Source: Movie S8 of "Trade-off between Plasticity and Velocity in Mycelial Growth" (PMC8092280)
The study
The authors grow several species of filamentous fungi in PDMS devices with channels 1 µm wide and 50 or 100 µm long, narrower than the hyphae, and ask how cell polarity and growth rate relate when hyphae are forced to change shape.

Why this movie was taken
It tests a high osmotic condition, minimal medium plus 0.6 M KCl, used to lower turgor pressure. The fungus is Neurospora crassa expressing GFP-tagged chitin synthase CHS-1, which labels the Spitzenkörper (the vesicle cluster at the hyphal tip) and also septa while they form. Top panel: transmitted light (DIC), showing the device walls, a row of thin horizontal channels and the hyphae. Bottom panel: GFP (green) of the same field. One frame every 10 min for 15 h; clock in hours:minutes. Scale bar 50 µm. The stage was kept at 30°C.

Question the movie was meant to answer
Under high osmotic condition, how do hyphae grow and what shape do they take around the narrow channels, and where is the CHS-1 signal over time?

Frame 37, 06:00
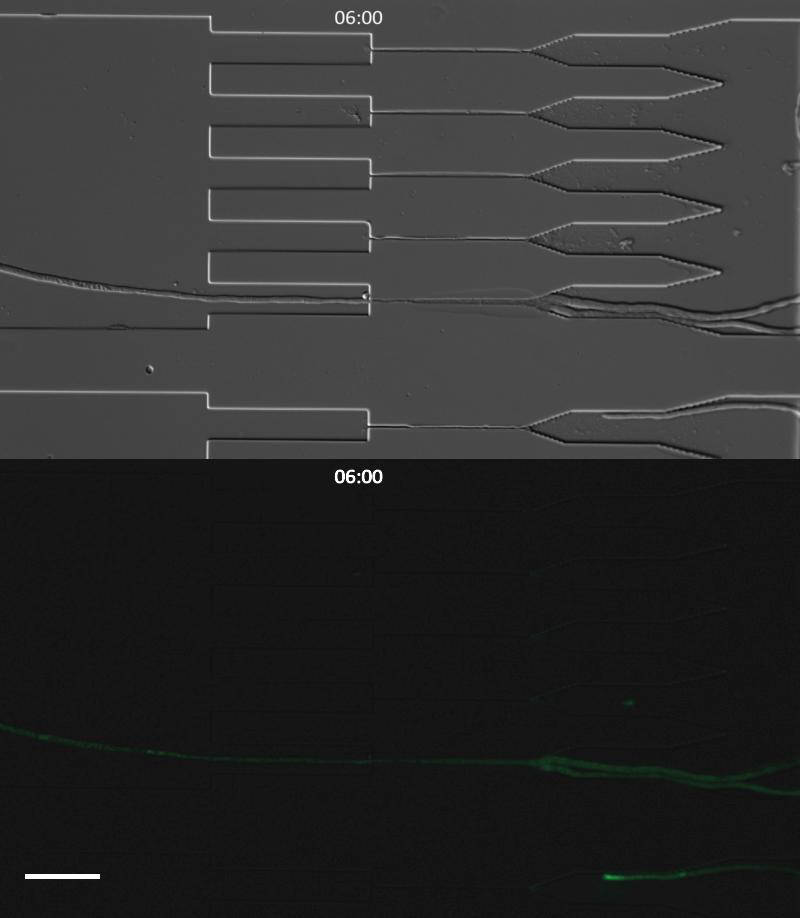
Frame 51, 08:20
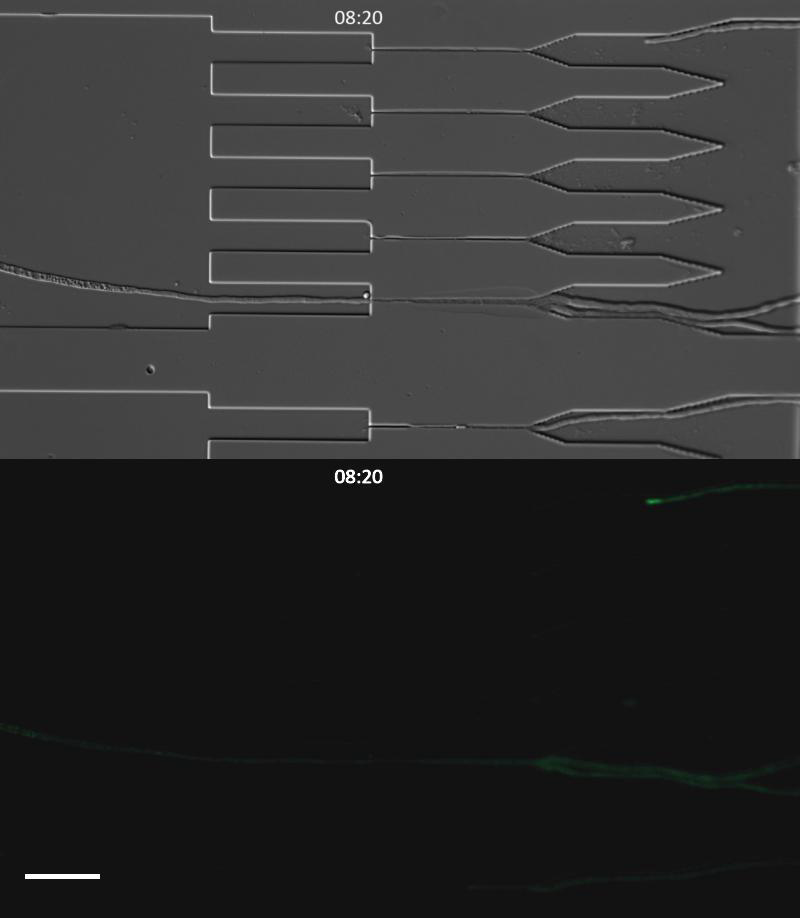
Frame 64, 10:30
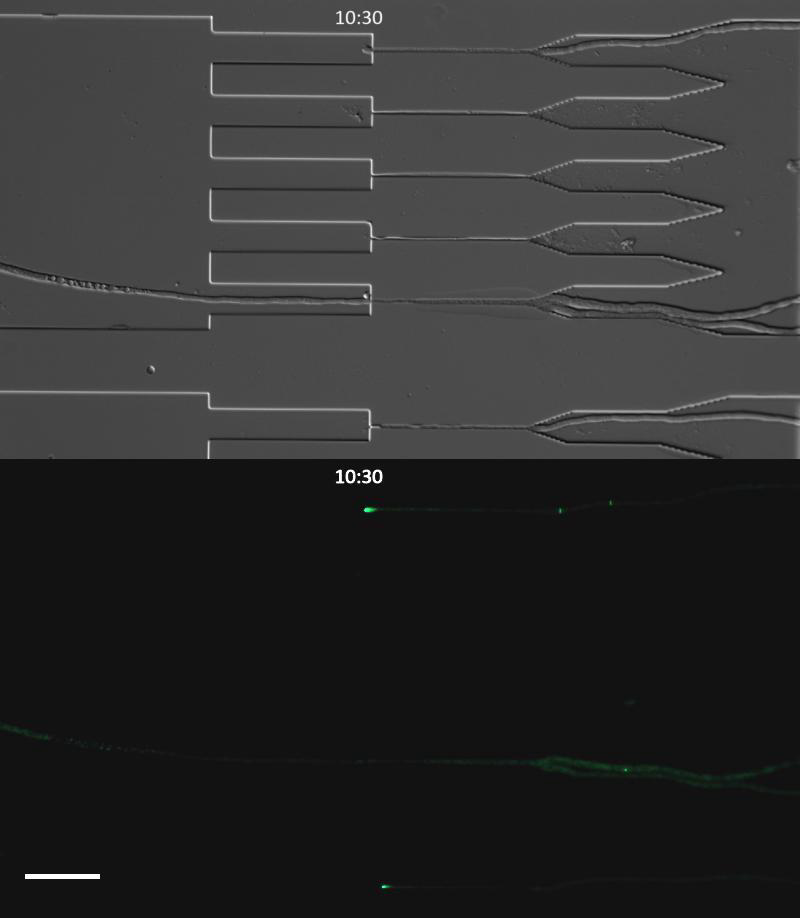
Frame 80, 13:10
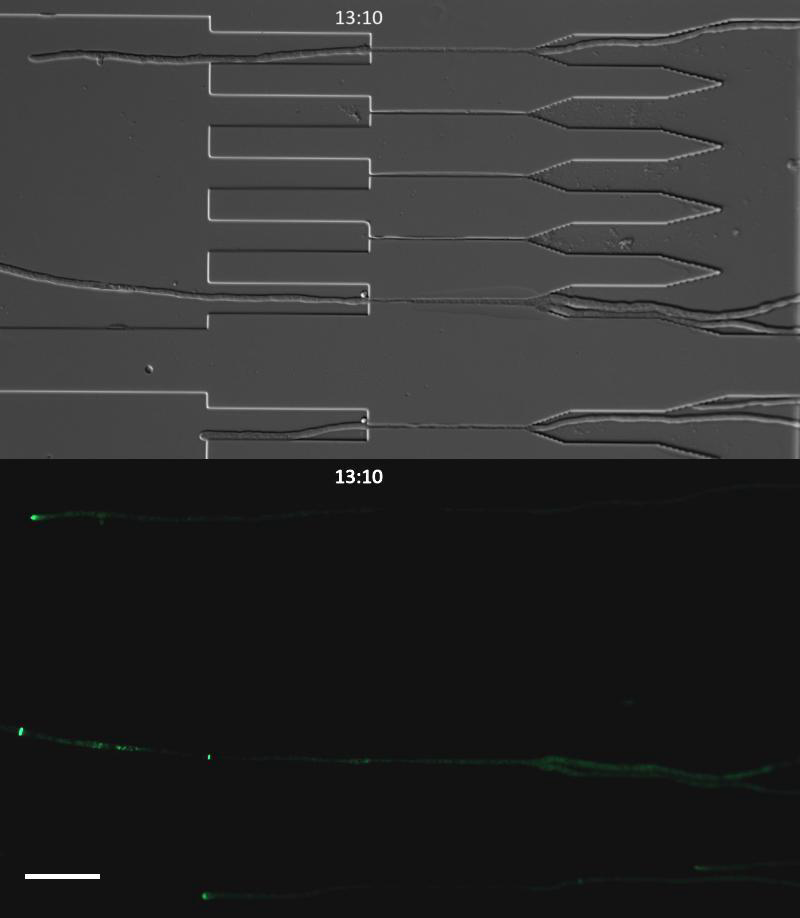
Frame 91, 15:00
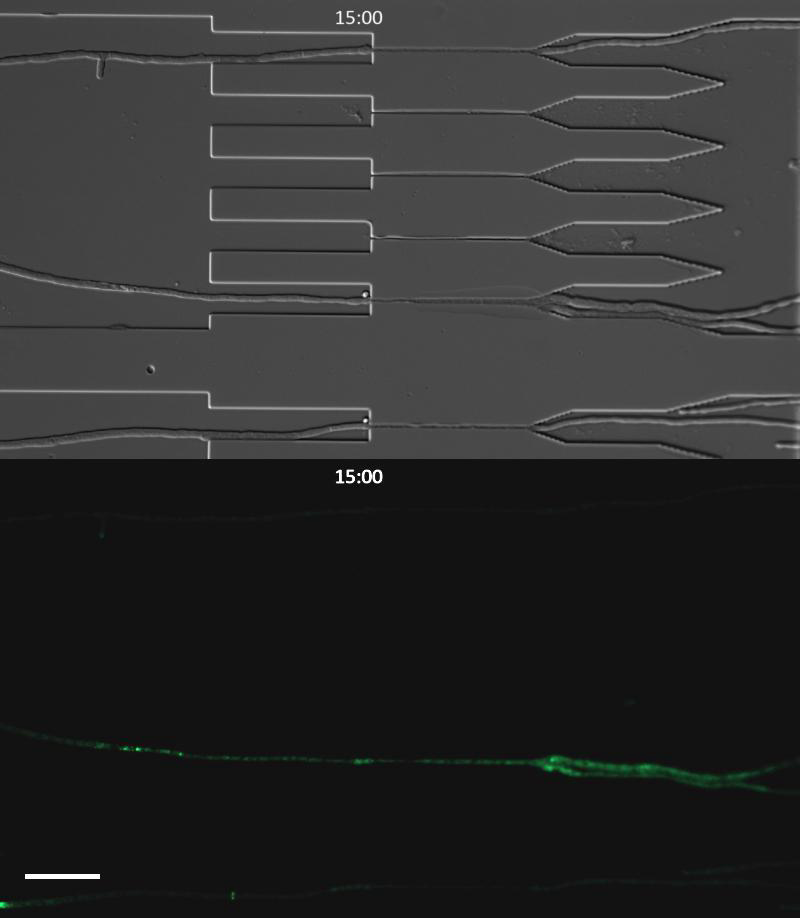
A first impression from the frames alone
Under 0.6 M KCl, hyphae leave the 1 µm channel as one broad tube with focused CHS-1, without lasting ballooning or apical splitting. Seen: both emerging tips carry a compact apical CHS-1 patch at the exit, rebuild a cylindrical tube, and keep one main apex for over 100 µm. The earliest hypha, already out at frame 1, is also a single tube. Context from the summary: in the companion movie without stated KCl, one tip stopped for good in the channel and another ballooned and split at the exit. Inference: slower extension at lower turgor may let vesicle delivery and wall expansion stay matched when confinement ends. Only three exits are seen, turgor is unmeasured, and KCl also changes ionic conditions.

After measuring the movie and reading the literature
Salt lets squeezed fungal tips exit as tubes
In salty medium all three threads of the bread mould Neurospora seen beyond a one-micrometre channel are single tubes, a result the source paper itself reports, and three threads are too few to prove it from this movie.

A hypha forced through a channel narrower than itself must rebuild a tube when the walls fall away. In ordinary medium Neurospora often fails: in Movie S5 the one hypha that exits inflates into a dome and sprouts small branches. With 0.6 M KCl the first reader saw orderly exits, and this is right: 3 of 3 hyphae beyond a channel are single tubes. Only 2 exits are filmed; both tips carry a compact CHS-1 patch and extend about 240 µm with one main apex. The top one pauses about 20 min at the exit, bulges slightly and resumes; its branch is lateral and well behind the tip.

The movie alone does not prove an effect of KCl. In no-KCl S3 about 6 of 15 exits are tubular by eye; pooled with S5 the comparison is 10 of 16 swollen against 0 of 3, P about 0.09. Fig. 1F puts depolarised hyphae at only about a quarter without KCl, so three tubes could well be chance. The weight comes from the paper's larger set: passage 33% to 75% and no depolarised hyphae in KCl.

The finding is therefore the authors' own. Fig. 4G plots a hypha from this movie at 81, 89 and 101 µm/h, agreeing with my top track, and Fig. 5 gives the same model of slow growth and low pressure. The cause is untested: speed, pressure, width and ions change together, and elastic modulus rather than turgor was measured. In Fusarium wall mutants sorbitol rescues passage as KCl does, which argues against a purely ionic effect but does not separate pressure from speed.

Several measurements go against a simple story. The bottom hypha approached faster (128-168 µm/h) than the top one (84-108 µm/h), yet also exited as a tube. It did not maintain growth: it nearly stalled for about 100 min in the channel while CHS-1 fell to 7-24 grey levels, and recovered before exit. GFP in the middle hypha held at 17-24 in those frames, so this is not a global intensity change. A bright plug appeared ahead of the tip at the start of the stall and was later expelled as a bead; the top channel had no persistent plug. Yet the tip moved again with the plug still ahead, so obstruction is likely, not shown. Another tip was not seen to enter the occupied middle channel.

Verdict: real in 3 of 3, already reported and better counted by the authors. What remains beyond their text is one hypha's loss and recovery of apical CHS-1, probably caused by a device plug.

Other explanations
(1) Lower turgor itself limits inflation, whatever the speed. FOR: modulus falls about fourfold; soft-tip argument in PMC8262946; KCl or sorbitol rescues Fusarium wall mutants in PMC12345142; the fast bottom hypha still exits as a tube. AGAINST: within KCl, slower hyphae pass more often (Fig. 4F). About 40%, not exclusive of the main one. (2) Chance or a selected movie. FOR: Fig. 1F shows only about a quarter of no-KCl N. crassa as depolarised (read from the bar), so three tubes in a row would occur about 4 times in 10 by chance; this corrects my earlier, too low figure of 4%, which used the pass rate. AGAINST: the paper saw no depolarised hyphae in its KCl set. As account of S8 alone: cannot be excluded; of the paper's whole set: about 10%. (3) Ionic or wall effect of KCl: untested here; about 10%. (4) Plug in the channel causes the bottom stall. FOR: a bright plug lies a few µm ahead of this tip from frame 42, when the stall starts, and is expelled as a bead; the top channel shows no persistent plug and no stall inside the channel. AGAINST: the plug is still ahead in frames 55-63 while the tip moves again. About 60%, one hypha. The S5 arrested tip halts at a dark channel segment. Does not explain exit shape.

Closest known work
PMC8092280 (source, opened): same result, same movie, with counts; nothing is left as new for the exit shape. PMC8262946 (commentary, opened): same observation, soft-tip and turgor explanation, no new data in the passages read. PMC12345142 (opened): 0.6 M KCl or sorbitol restores channel passage in Fusarium oxysporum wall mutants; different species and mutants. PMC6613077 (search listing only): Neurospora Spitzenkörper at obstacles. Left over: one hypha's CHS-1 dip and recovery in the channel.

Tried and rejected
Automatic tube width from DIC: failed, walls set the result. Leftmost-threshold tracker: wrong values after the top tip left the field (frames 82-91) and in the bottom lane (frames 43, 85-88), discarded; a fixed-row kymograph and a noise-based threshold were used in the channel. In a check the tracker misses or misplaces the bottom tip in frames 48 and 54. Drift of -4.8 to +6 px corrected. First script failed at the scale bar, redone. GFP not compared between movies because the S5 background rises strongly. S3 tally is by eye from sampled frames, exits already present included, and some tubes in its last field may loop back from other channels. My first chance estimate (4%) was withdrawn.

